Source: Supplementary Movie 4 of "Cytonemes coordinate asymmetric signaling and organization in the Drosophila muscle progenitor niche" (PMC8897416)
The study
AMPs are stem-like cells that lie on the basal side of the wing-disc epithelium, which acts as their niche. The authors image the thin, actin-based signalling filopodia of AMPs, called cytonemes, and test what they do in signalling and in how the AMPs are organised.

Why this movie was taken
It is part of the basic live description of AMP cytonemes in an otherwise normal disc, cultured ex vivo. Green is a membrane marker in the AMPs (CD2:GFP according to the text; the genotype is missing from the legend available). The disc epithelium is unmarked and so appears dark. The three panels appear to be orthogonal views of one volume: a large face-on view (top left) and two side views (right and bottom); the thin crossing lines are viewer guides. Spinning-disc confocal, one time point per minute; the printed clock runs from 00:00 to 01:03, read as hours:minutes. Scale bar 10 µm.

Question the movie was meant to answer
How do AMP cytonemes behave over about an hour, individually and as a group, in the space they occupy?

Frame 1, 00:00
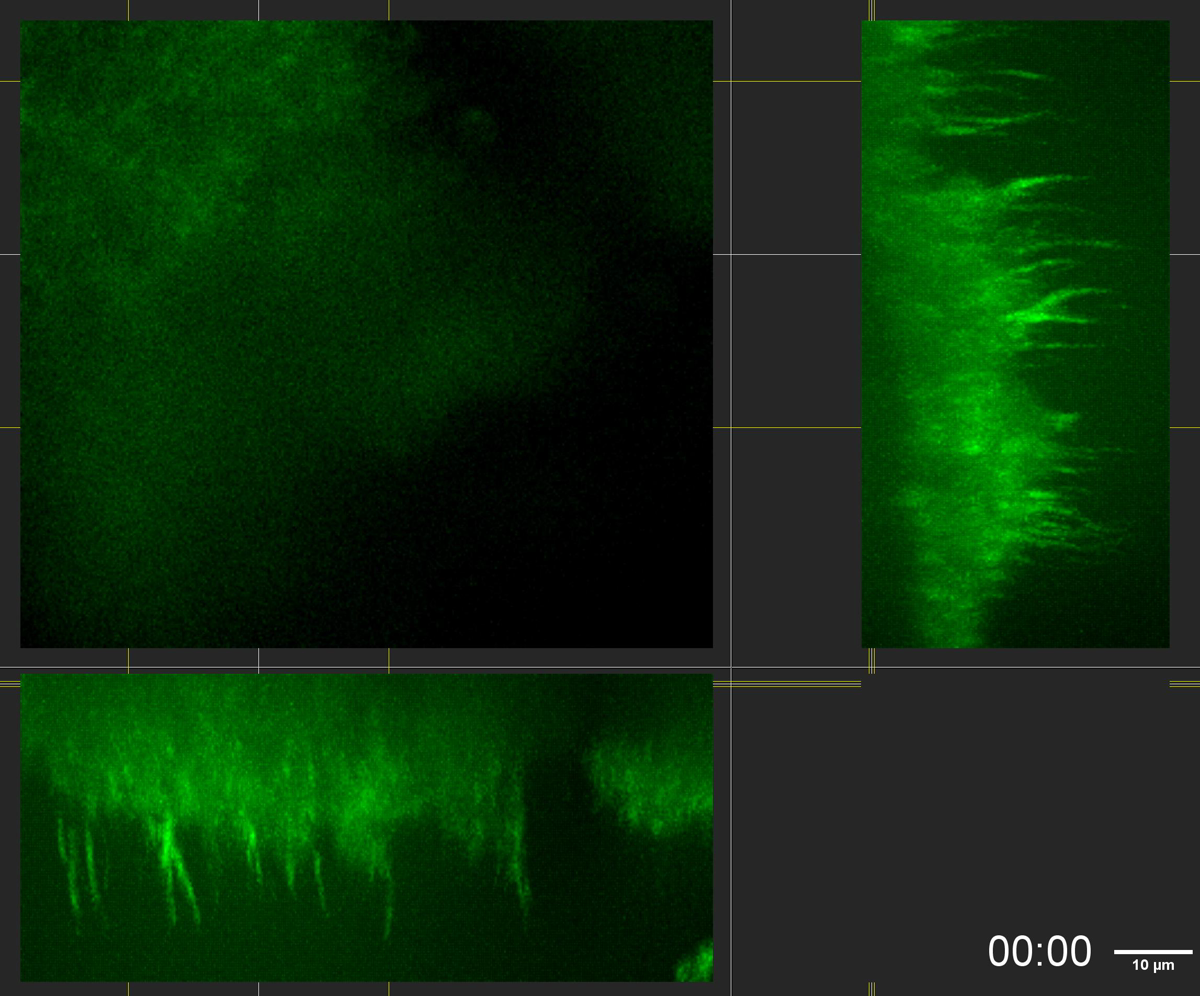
Adult muscle progenitors, the stem-like cells that later build the fly's flight muscles, form a layered population on the basal side of the wing-disc epithelium. The epithelium is their niche: it expresses the FGFs Thisbe and Pyramus, the progenitors express the receptor Heartless, and these ligands control progenitor number and location (PMC8021398). The progenitors reach it with cytonemes, actin-supported membrane extensions thought to carry receptor to the source and to hold a cell against the niche by adhesion. Here a membrane marker outlines only the progenitors, so the movie can ask whether these contacts are fixed or continually rebuilt, and whether neighbouring cytonemes act together.

At the start, the progenitor layer is already strongly polarised. In both side views, dozens of cytonemes leave one face of the cell mass and run roughly parallel for about 10–15 µm into unlabelled space, which is probably the epithelium; companion movies of the study show them passing between disc cells. The opposite face is blurred and partly outside the imaged volume, so processes there cannot be judged. Cytonemes are clustered rather than evenly spaced, and some converge at their bases into a fork, either branching from one cell or arising from close neighbours. Each side view projects a block of tissue about 30–45 µm thick, so one structure can appear in both, and strands that seem to meet may lie apart. Their different lengths could reflect different stages of growth and retraction or different target depths; one frame cannot tell.

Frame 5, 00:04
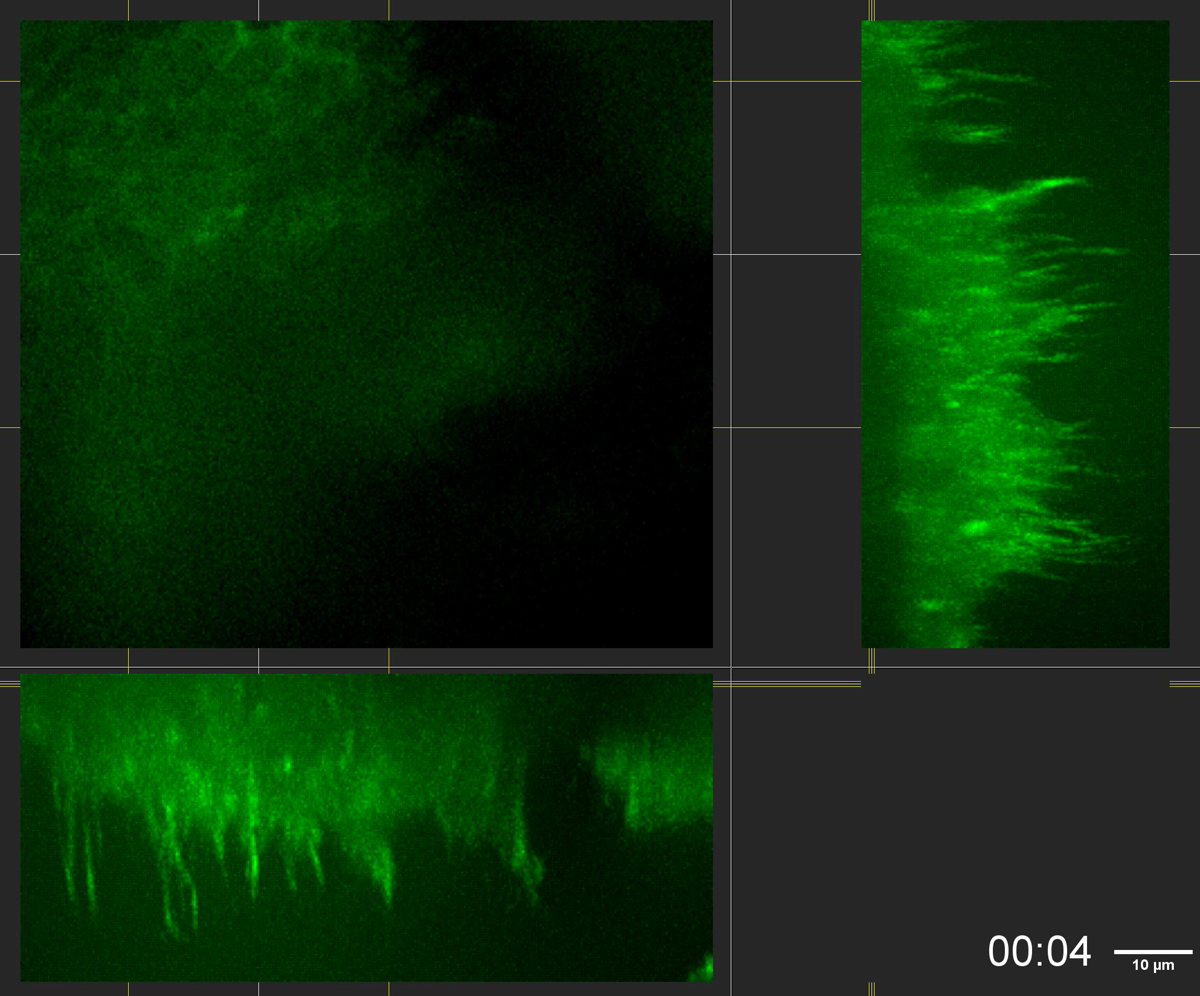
Individual cytonemes are being remodelled within minutes while the progenitor layer keeps its polarised fringe. One long cytoneme in the lower side view ends about 4 µm closer to the cells, its outer part now a short tapered bundle. The prominent fork, probably the same group seen in both side views, loses its bright common base: from the side it breaks into finer, splayed processes, and in the lower view it reads as two separate strands that still reach at least as far. Its thick neighbour persists and brightens toward its tip in both views. Because these changes differ between neighbours, whole-tissue drift alone cannot explain them.

About 1 µm per minute is in the range known for actin-based filopodia, so local imbalance between actin assembly and disassembly probably drives the length changes. Brightening could mean more membrane, or several cytonemes bundling together. Clusters stay in place as their members change, perhaps because shared gaps between epithelial cells guide them; coordinated behaviour is not yet evident.

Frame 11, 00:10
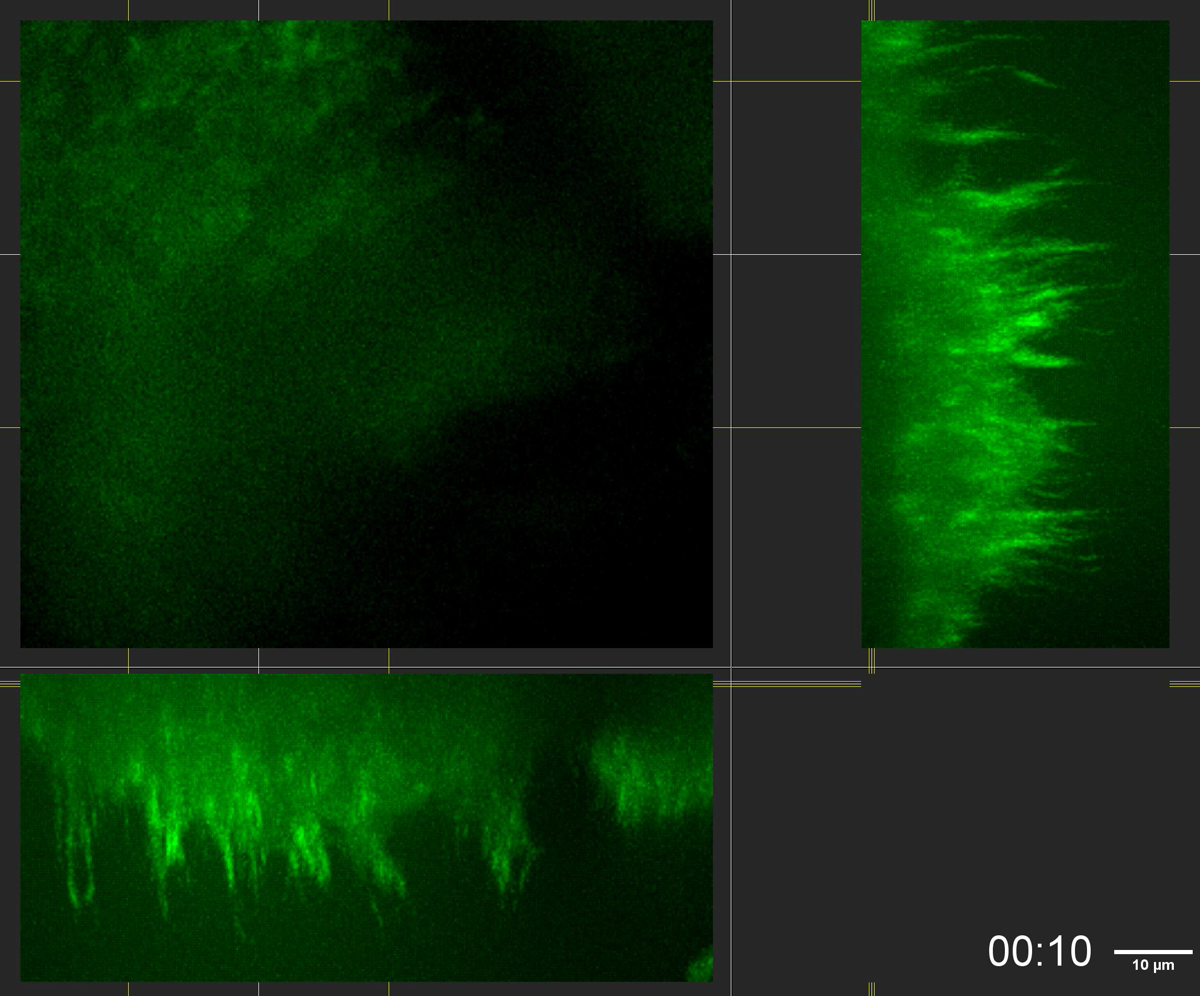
The progenitors keep their fringe toward the presumed epithelium while the cytonemes within it turn over out of step. Near the middle of the layer, a thin strand seen in both side views draws back by about 2 µm until 00:06 and becomes a stout, bright process at the same place, which then regains only about 2 µm by 00:10. Membrane may have piled into a shortening cytoneme, or a new one may have taken its position. A thin, long neighbour holds nearly the same reach throughout, so some processes are stable while others are rebuilt, possibly because contact with the epithelium stabilises them, although no contact is resolved here.

The thick cytoneme with the bright tip broadens, then frays into separate strands by 00:09 and dims. This favours the earlier idea that it was a bundle, either of several cytonemes or of branches from one cell. In the lower side view, the forked pair loses most of its bright outer length, leaving a thick stub with a faint strand at nearly the old depth, while neighbouring processes gather into brighter tufts. At one end of that view, two cytonemes with separate bases bend their tips together by 00:09–00:10, as if they share one spot, although they may overlap only in projection. Grouping is becoming clearer, but synchronised growth is not.

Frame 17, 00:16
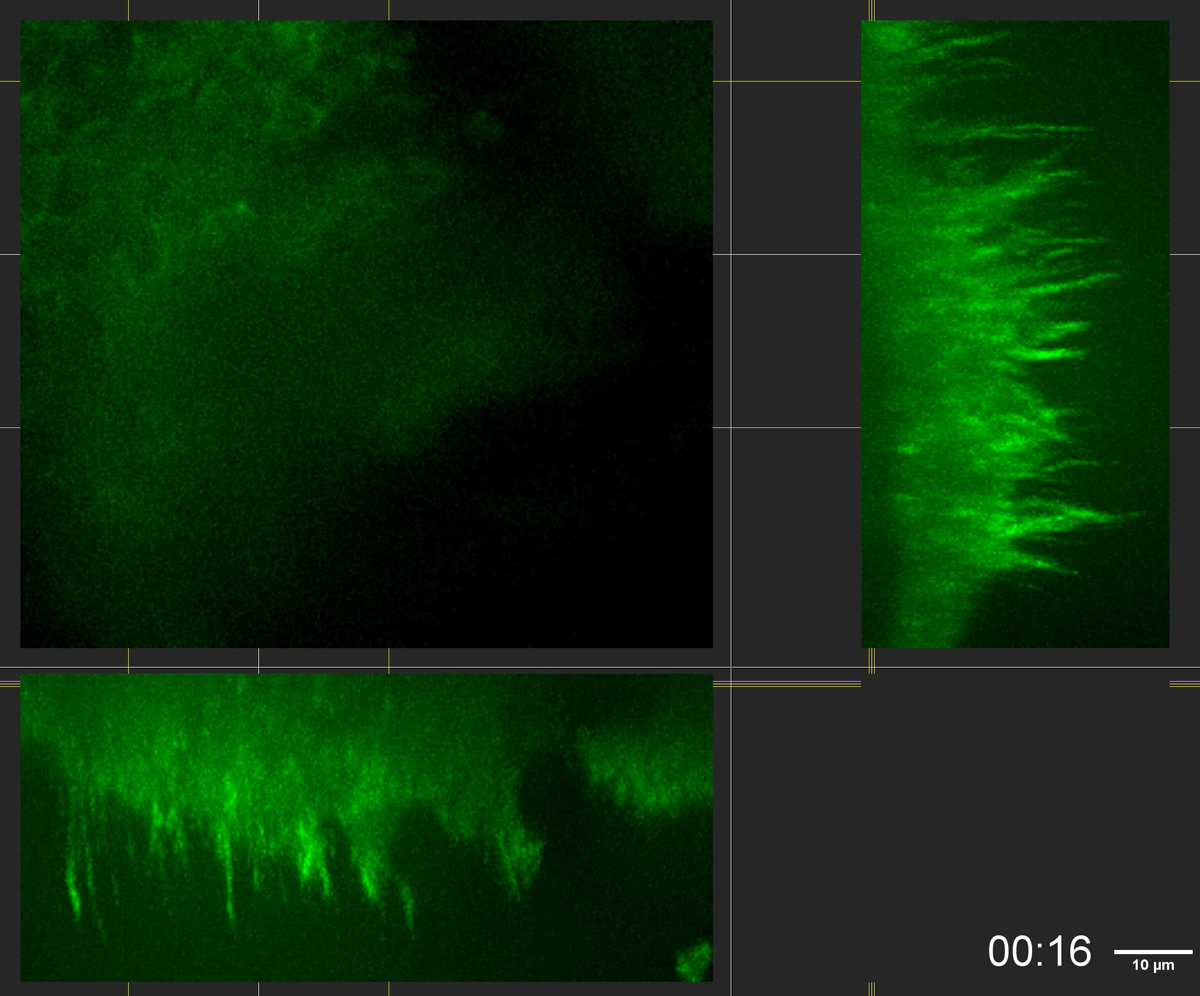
Adult muscle progenitors are both extending and withdrawing cytonemes from the same face, so the fringe persists while its members turn over. In the lateral side view, a lone cytoneme near one end lengthens steadily from 00:10, adding about 8 µm by 00:15. That rate, near 1.5 µm per minute, suggests sustained actin assembly rather than one sudden burst. Meanwhile, the stout mid-layer cytoneme persists and gains about 1–2 µm, while the bright tuft beside it thins to slender prongs. A long, single shaft has also appeared in both side views by about 00:11 and keeps most of its reach.

Near the other end, several nearly parallel strands gather by 00:13 into a brighter, tapered bundle that later projects about 4 µm farther. This is a clear sign of local group behaviour, perhaps through mutual adhesion or a shared gap in the epithelium. It remains local: in the lower side view, the remnant of the old fork carries a bright swelling near its far end around 00:12, with little visible shaft between swelling and stub, and by 00:16 both parts have dimmed while nearby cytonemes remain long. Membrane can therefore gather far out on a thin cytoneme and be lost again within minutes.

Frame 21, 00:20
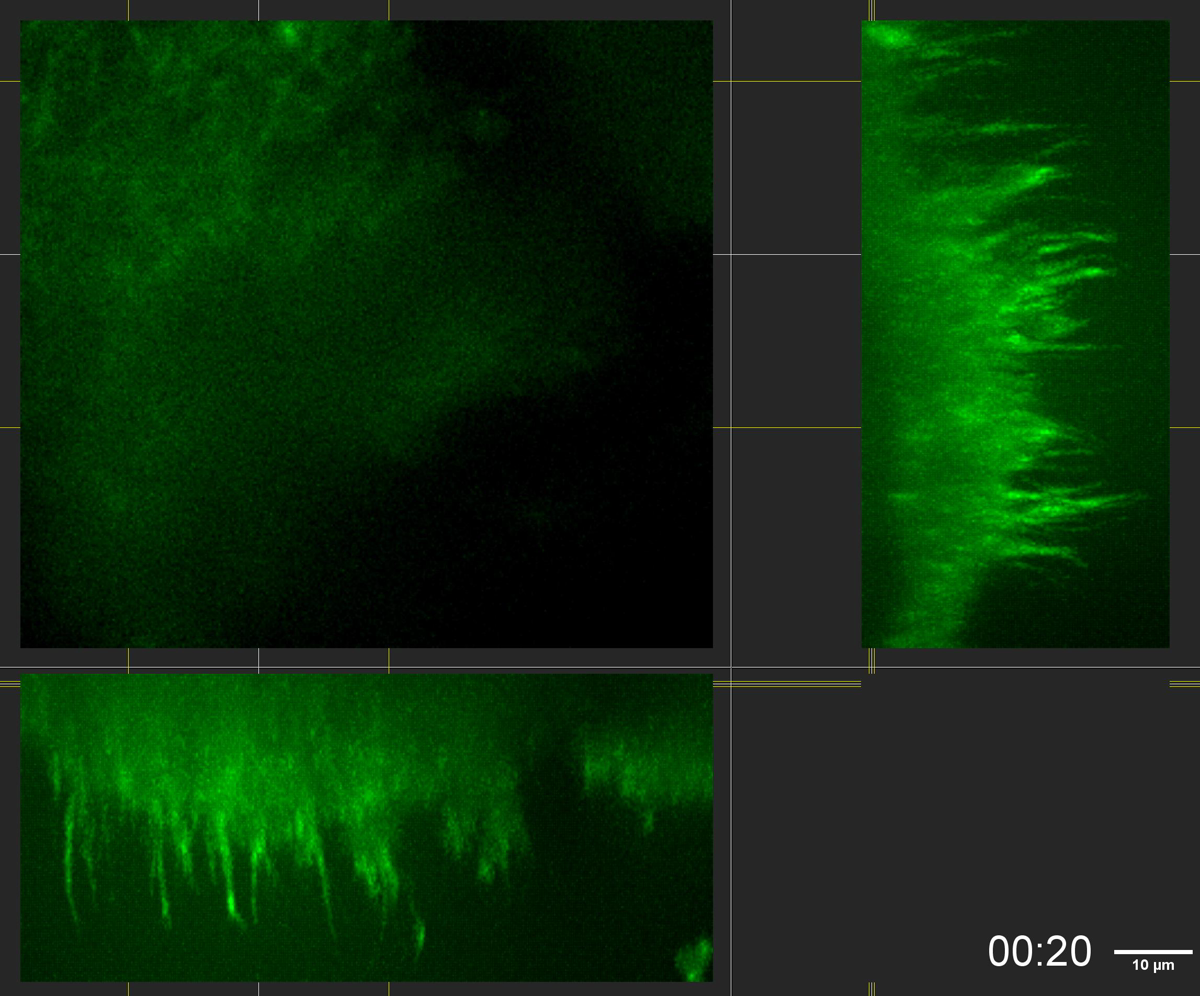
The progenitors are now regrouping cytonemes as well as changing their length. In the lateral side view, the tapered bundle near one end opens into several separate strands by 00:19–00:20, yet its longest member keeps nearly the same reach. Toward the other end, loosely spaced strands draw into a compact, brighter bundle at 00:17 that is still there at 00:20. Bundling therefore looks reversible and local, as expected if neighbouring cytonemes adhere weakly or share a gap in the epithelium, though neither is resolved.

Reach also does not require thickness: the stout mid-layer cytoneme thins while a faint outer strand extends it by up to about 5 µm by 00:20. The same change shows in both side views, so it is unlikely to be a viewing effect; membrane may spread along a lengthening core, or bundled partners may have left it.

In the lower side view, another cytoneme gains about 5 µm between 00:17 and 00:19, probably by actin assembly, while the long shaft beside it holds its length. A deeper one advances about 3 µm with a bright tip on a thin shaft. The progenitors still show no layer-wide synchrony.

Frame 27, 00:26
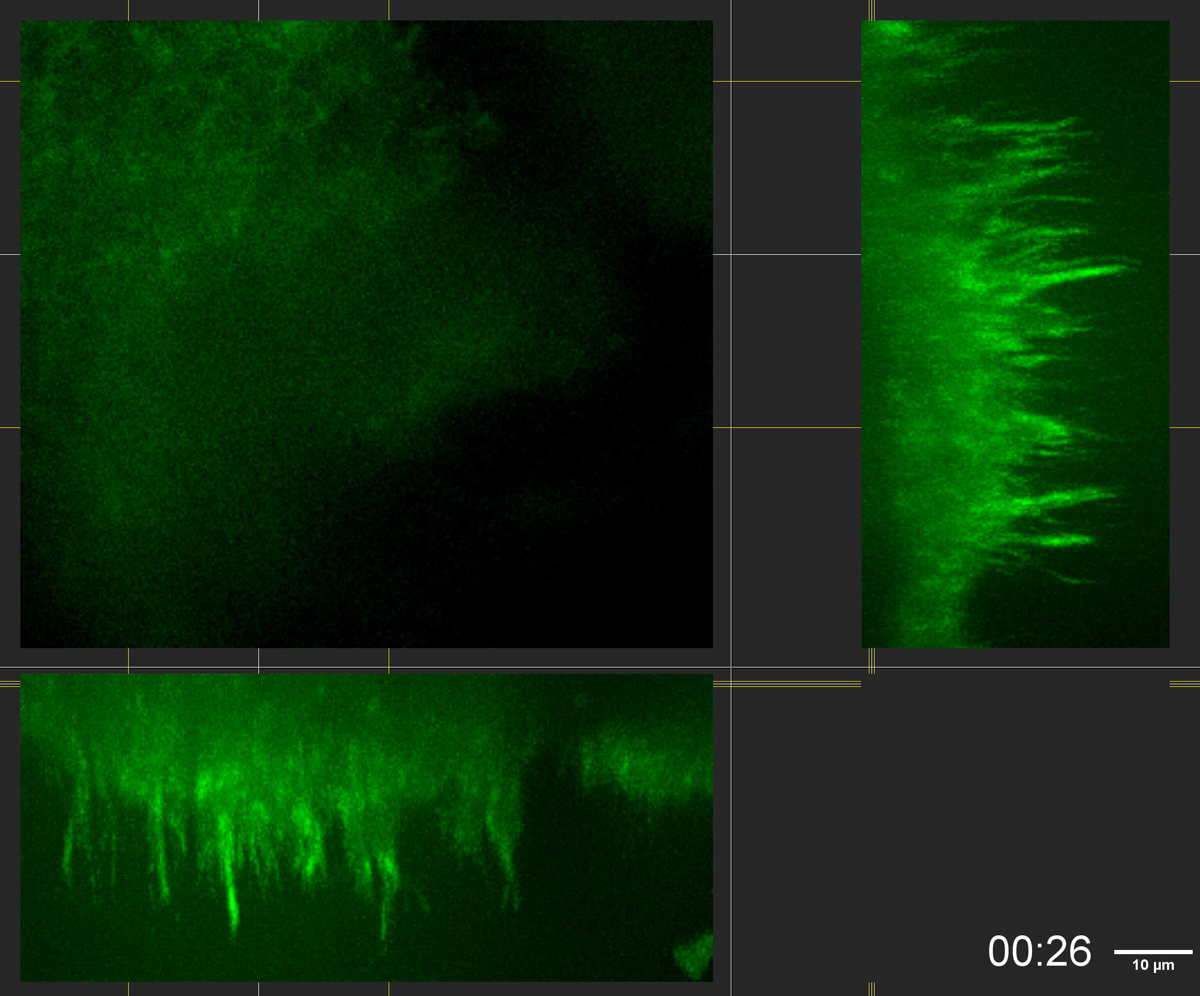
Progenitors are now consolidating some cytonemes while loosening others. Midway along the lateral side view, curved, separate strands draw together from about 00:22 and by 00:26 form one bright, nearly straight projection reaching roughly 2 µm farther. The lower side view shows the same projection end on to that spread, as one slender shaft throughout, and its outer part brightens by about half in both views. Membrane, and probably additional cytonemes, therefore gather on a long-lived shaft. Lateral adhesion could align them, and straightening suggests tension or a stiffer actin core, though tension was not measured. Near one end, the splayed strands also tighten into a single bright one, yet it reaches 3–4 µm less far, so bundling does not dictate growth. The compact group toward the other end holds until about 00:24, then loosens, again supporting reversible association.

In the lower side view, one outer cytoneme withdraws by about 5 µm. The separate progenitor patch shows a whole cytoneme lifetime: a process becomes clear at 00:20, is longest, at about 8 µm, at 00:21 and is gone by 00:25. Lifetimes clearly differ. The deep, bright-tipped process disappears within one minute, faster than any withdrawal followed here, so it may have lost its membrane or swung into its neighbours rather than simply retracted.

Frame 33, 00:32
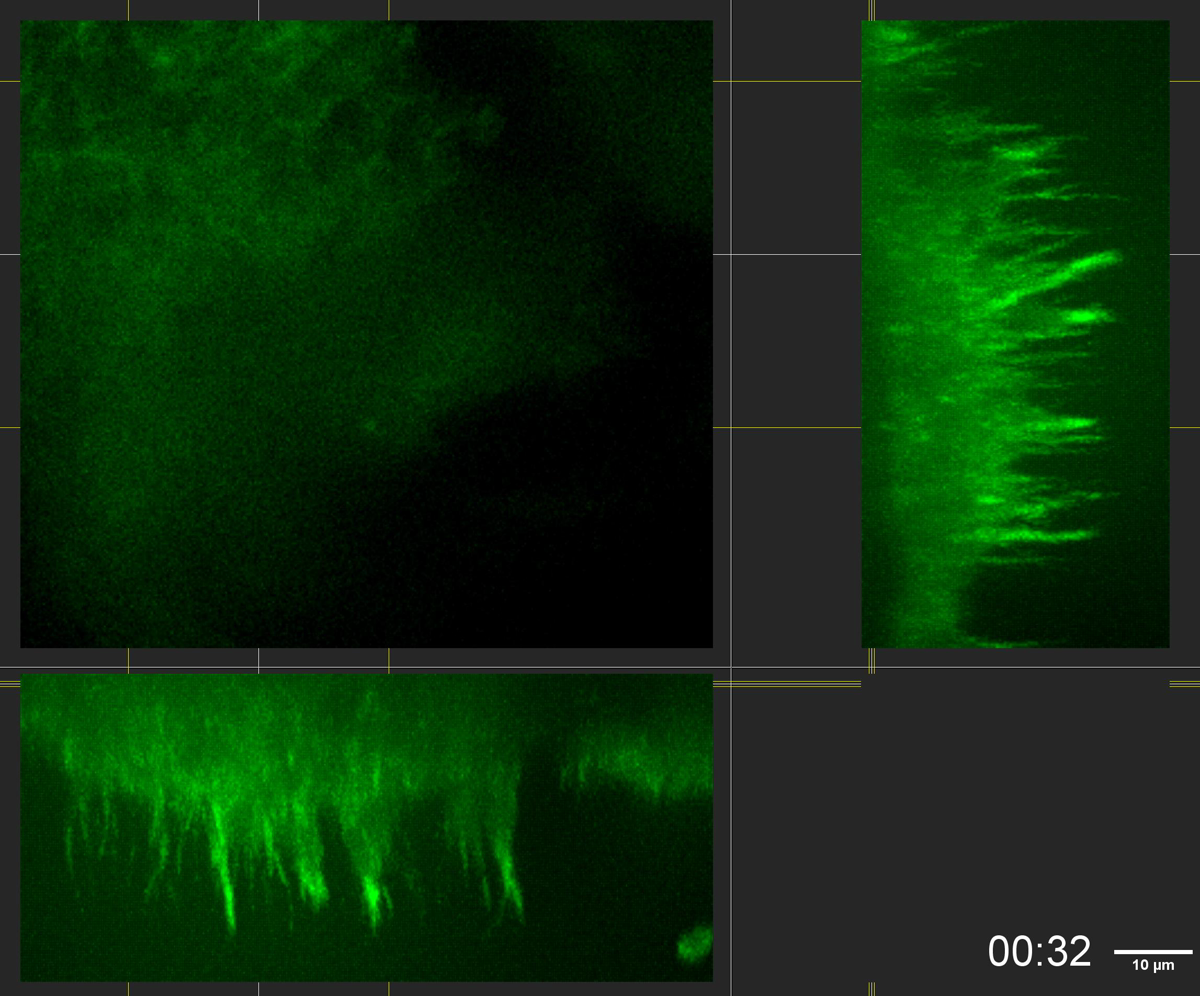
Several progenitor clusters are now gathering membrane near their outer ends, with little net growth. The projection that consolidated by 00:26 thickens and, in the lateral side view, straightens from a curve into an oblique rod by 00:30–00:32. Its tip stays within about 1 µm of its depth in both side views, so the tip may be anchored while the shaft comes under tension or stiffens as actin filaments bundle. Loose strands beside it draw together from about 00:29 into a bright end on a faint shaft, gaining roughly 2 µm. Farther along, another tuft dims, then returns as a compact strand at 00:32. These two bright ends also appear in the lower side view at the same depths; being compact from two directions, they are true local accumulations and not chance overlap. The bundle beyond them frays, and its longest strand first reaches 2–3 µm farther, then fades.

The outer cluster of the lower side view gives the clearest joining so far. At 00:27–00:28 two cytonemes leave separate bases with a gap between them; by 00:29–00:30 their ends meet in a bright, splayed foot. Cytonemes from different places probably converge on one spot, although this cluster is visible from one direction only. Tip convergence could thus explain some bright ends, but brightness alone does not show contact with the epithelium.

